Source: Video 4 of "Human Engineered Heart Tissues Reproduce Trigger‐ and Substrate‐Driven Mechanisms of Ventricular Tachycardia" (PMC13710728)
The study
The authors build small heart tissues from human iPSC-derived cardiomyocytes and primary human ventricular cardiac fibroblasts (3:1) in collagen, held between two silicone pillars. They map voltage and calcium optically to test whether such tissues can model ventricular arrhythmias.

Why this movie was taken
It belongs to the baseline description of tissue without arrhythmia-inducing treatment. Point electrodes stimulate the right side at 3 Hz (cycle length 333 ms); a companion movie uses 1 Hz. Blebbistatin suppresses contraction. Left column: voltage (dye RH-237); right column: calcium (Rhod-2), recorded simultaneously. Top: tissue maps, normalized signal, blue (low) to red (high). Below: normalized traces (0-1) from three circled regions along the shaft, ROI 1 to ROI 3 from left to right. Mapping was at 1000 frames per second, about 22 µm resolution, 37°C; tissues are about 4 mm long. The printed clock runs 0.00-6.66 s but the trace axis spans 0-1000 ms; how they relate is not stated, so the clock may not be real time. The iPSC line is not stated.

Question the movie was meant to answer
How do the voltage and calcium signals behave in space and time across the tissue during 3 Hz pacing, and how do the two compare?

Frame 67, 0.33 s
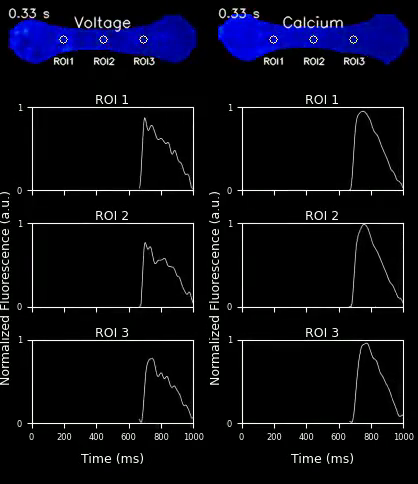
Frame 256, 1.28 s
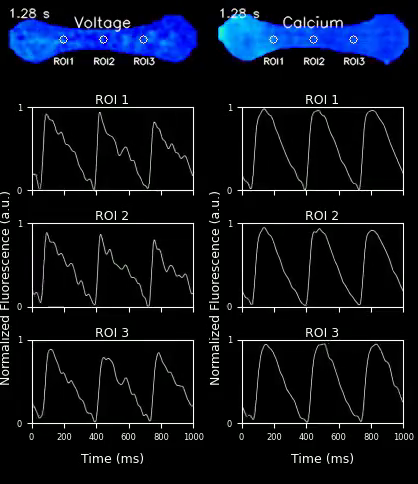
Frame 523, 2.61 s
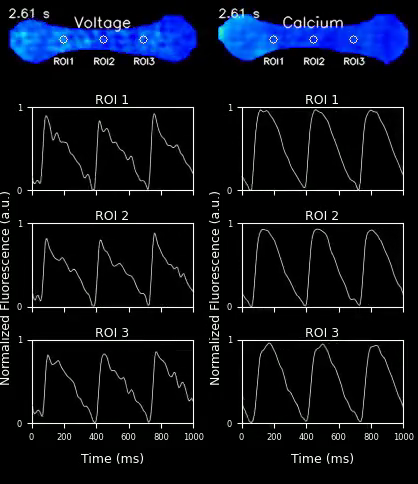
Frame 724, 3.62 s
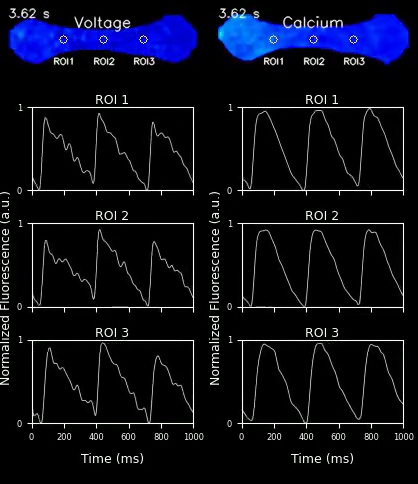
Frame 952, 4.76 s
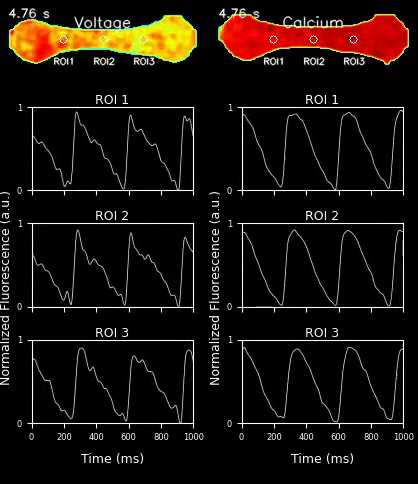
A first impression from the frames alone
The wave slows and its front becomes lopsided as it enters the far wide end. Seen: in every early-activation frame (77, 343, 609, 876, 1142) the shaft is depolarized while the far end is still graded, and calcium stays lowest at its outer part. In frames 77 and 609 the lower rim of the far end activates last, so the front is tilted rather than symmetric. My summary put speed at about 0.11 m/s in the shaft and 0.05 m/s beyond it. Established: strand-to-sheet expansion causes source-sink mismatch and slowing. Inference: geometry, loss of alignment around the pillar or uneven fibroblast loading makes this junction the likely first site of block. That would matter in a tissue meant to model arrhythmia.

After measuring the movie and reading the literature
Electrical wave tilts before reaching the far end
In one small lab-grown human heart tissue paced three times a second, the electrical wave loses speed along the tissue and is already ahead on one edge in the middle of the narrow part, so its lopsided front is carried into the wide far end rather than created there.

First, the limits: this is one tissue, 20 beats at 3 Hz. Neither cause nor risk of block could be tested; no block was seen. The paper's Fig. 2, which shows this experiment, was not available.

A wave passing from a narrow strand into a wide one should slow, because few cells must excite many. The reader saw slowing and a lopsided front where the shaft meets the unpaced head. I rebuilt activation times by folding all beats on the pacing period; synthetic waves with and without a speed step were recovered.

The slowing is real. Mid-line voltage speed falls from 0.12 m/s through 0.10 and 0.08 to 0.06 in the far head, and calcium ends at 0.05. In voltage this is a slope beginning in the shaft; in calcium it is closer to a step. Near-simultaneous activation of the paced half probably flatters the upstream speed (inference).

The lopsided front is real but not made in the head. At 3 Hz, in both dyes, the lower edge begins to lag in mid-shaft, is 12-13 ms late at the neck, and 0-4 ms late at the far tip. Corrected for direction, the front is slowest in the left shaft and neck, and no slower in the head.

The 1 Hz movie of the same tissue partly contradicts this: there direction-corrected speed does fall on entry, in both dyes, which favours a junction effect. The lag near the neck is only 2-3 ms at 1 Hz, but that recording was smoothed more heavily, and in mid-shaft the calcium lag merely doubles with rate. Incomplete recovery does not explain the late edge, which has the longer diastolic interval. Slow upstrokes at the lower neck may be depth-averaged slow conduction.

I lean to anisotropic conduction losing its preferred axis in the head (50%): dogbone shafts elsewhere are better aligned than their knobs. Source-sink load remains a serious rival (27%). Right heads slow too in two of two drug-treated tissues, yet in one of them the wide-to-narrow left neck is equally slow. Field-stimulated tissue has no head-to-head delay, though its edges differ by 1-10 ms.

The paper calls baseline propagation uniform, yet its Suppl. Fig. 6B plots crowded, tilted isochrones in another control, and it reports head-neck slowing, block and rotors under drug. What is left as new is small: where the tilt starts, and that it is larger at the faster rate.

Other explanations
(a) Source-sink mismatch at the expansion (reader's main idea): 27% as main cause, plausible contributor. For: width about doubles (20 to 40 px); 1 Hz normal speed falls on entry in both dyes; calcium step at both rates; right heads slower than mid-shaft in 2 of 2 aLQTS tissues with left-to-right waves (S8 0.011-0.013 to 0.003-0.005; S6 0.010-0.013 to 0.007-0.008). Against: at 3 Hz slowing starts before widening and normal speed does not drop from left shaft to head; in two S6 windows the left neck, where the wave goes from wide to narrow, is as slow (0.006-0.007), so slowing there is not specific to expansion. S8 right-head values partly reflect circular activation (negative axial speeds).
(b) Fixed local defect or fibroblast patch at the lower left edge: 15%. For: one-sided lag and slow upstroke. Against: small at 1 Hz. The aLQTS right heads are other tissues and cannot exclude it here.
(c) Restitution: under 5%. Lower-edge diastolic interval is longer (97-104 against 87-91 ms).
(d) Display, filter or stimulation artefact: about 5%. For: field-stimulated control shows edge differences of about 1-10 ms without a travelling wave (8 ms frames, lower edge earlier), so edge times carry some error; paced half activates within about 3 ms, suggesting wide capture that inflates upstream speed. Against: tilt here has the opposite sign, grows smoothly, and is in both dyes.
(e) 'First site of block': untested. No block was seen in this movie.

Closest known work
Nearest: PMC13710728 (source, opened): head/neck slowing, block and rotors in aLQTS; Fig. S6B plots a crowded, tilted control front. Left as new: local speeds, where the tilt begins, and its change from 1 to 3 Hz, in one tissue.
PMC10932571 (opened): iPSC dogbone micro-tissues; shafts more aligned, NaV1.5/Cx43 increases limited to shafts. Differs: conduction compared between shaft lengths; no knob-versus-shaft local speed in the passages read.
PMC4217357 (opened): review; tissue expansions prone to block (citing Rohr). Same principle, not this preparation.
PMC6798176 (opened): optical upstroke slows with local CV and in the transverse direction; explains the slow lower-neck upstroke without lost excitability.
PMC5081362 (opened): simulated myofibroblast strands, current-to-load mismatch; only generally relevant.
PMC5874259, PMC3904970: seen in search, not opened.

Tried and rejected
Shorter recovery on the late edge: rejected, it is longer. Alternans: odd and even beats agree to about 2 ms. Threshold dependence: differences up to about 2 ms. 1 Hz voltage bootstrap: too few beats and phases, wide or NaN intervals. aLQTS movies: 8 ms frames, heavy smoothing, curved fronts, drug condition, so not used for absolute speed. My first version said normal speed does not drop at the junction without limit; the 1 Hz data contradict that, so it is now limited to 3 Hz. Main Fig. 2 could not be opened.

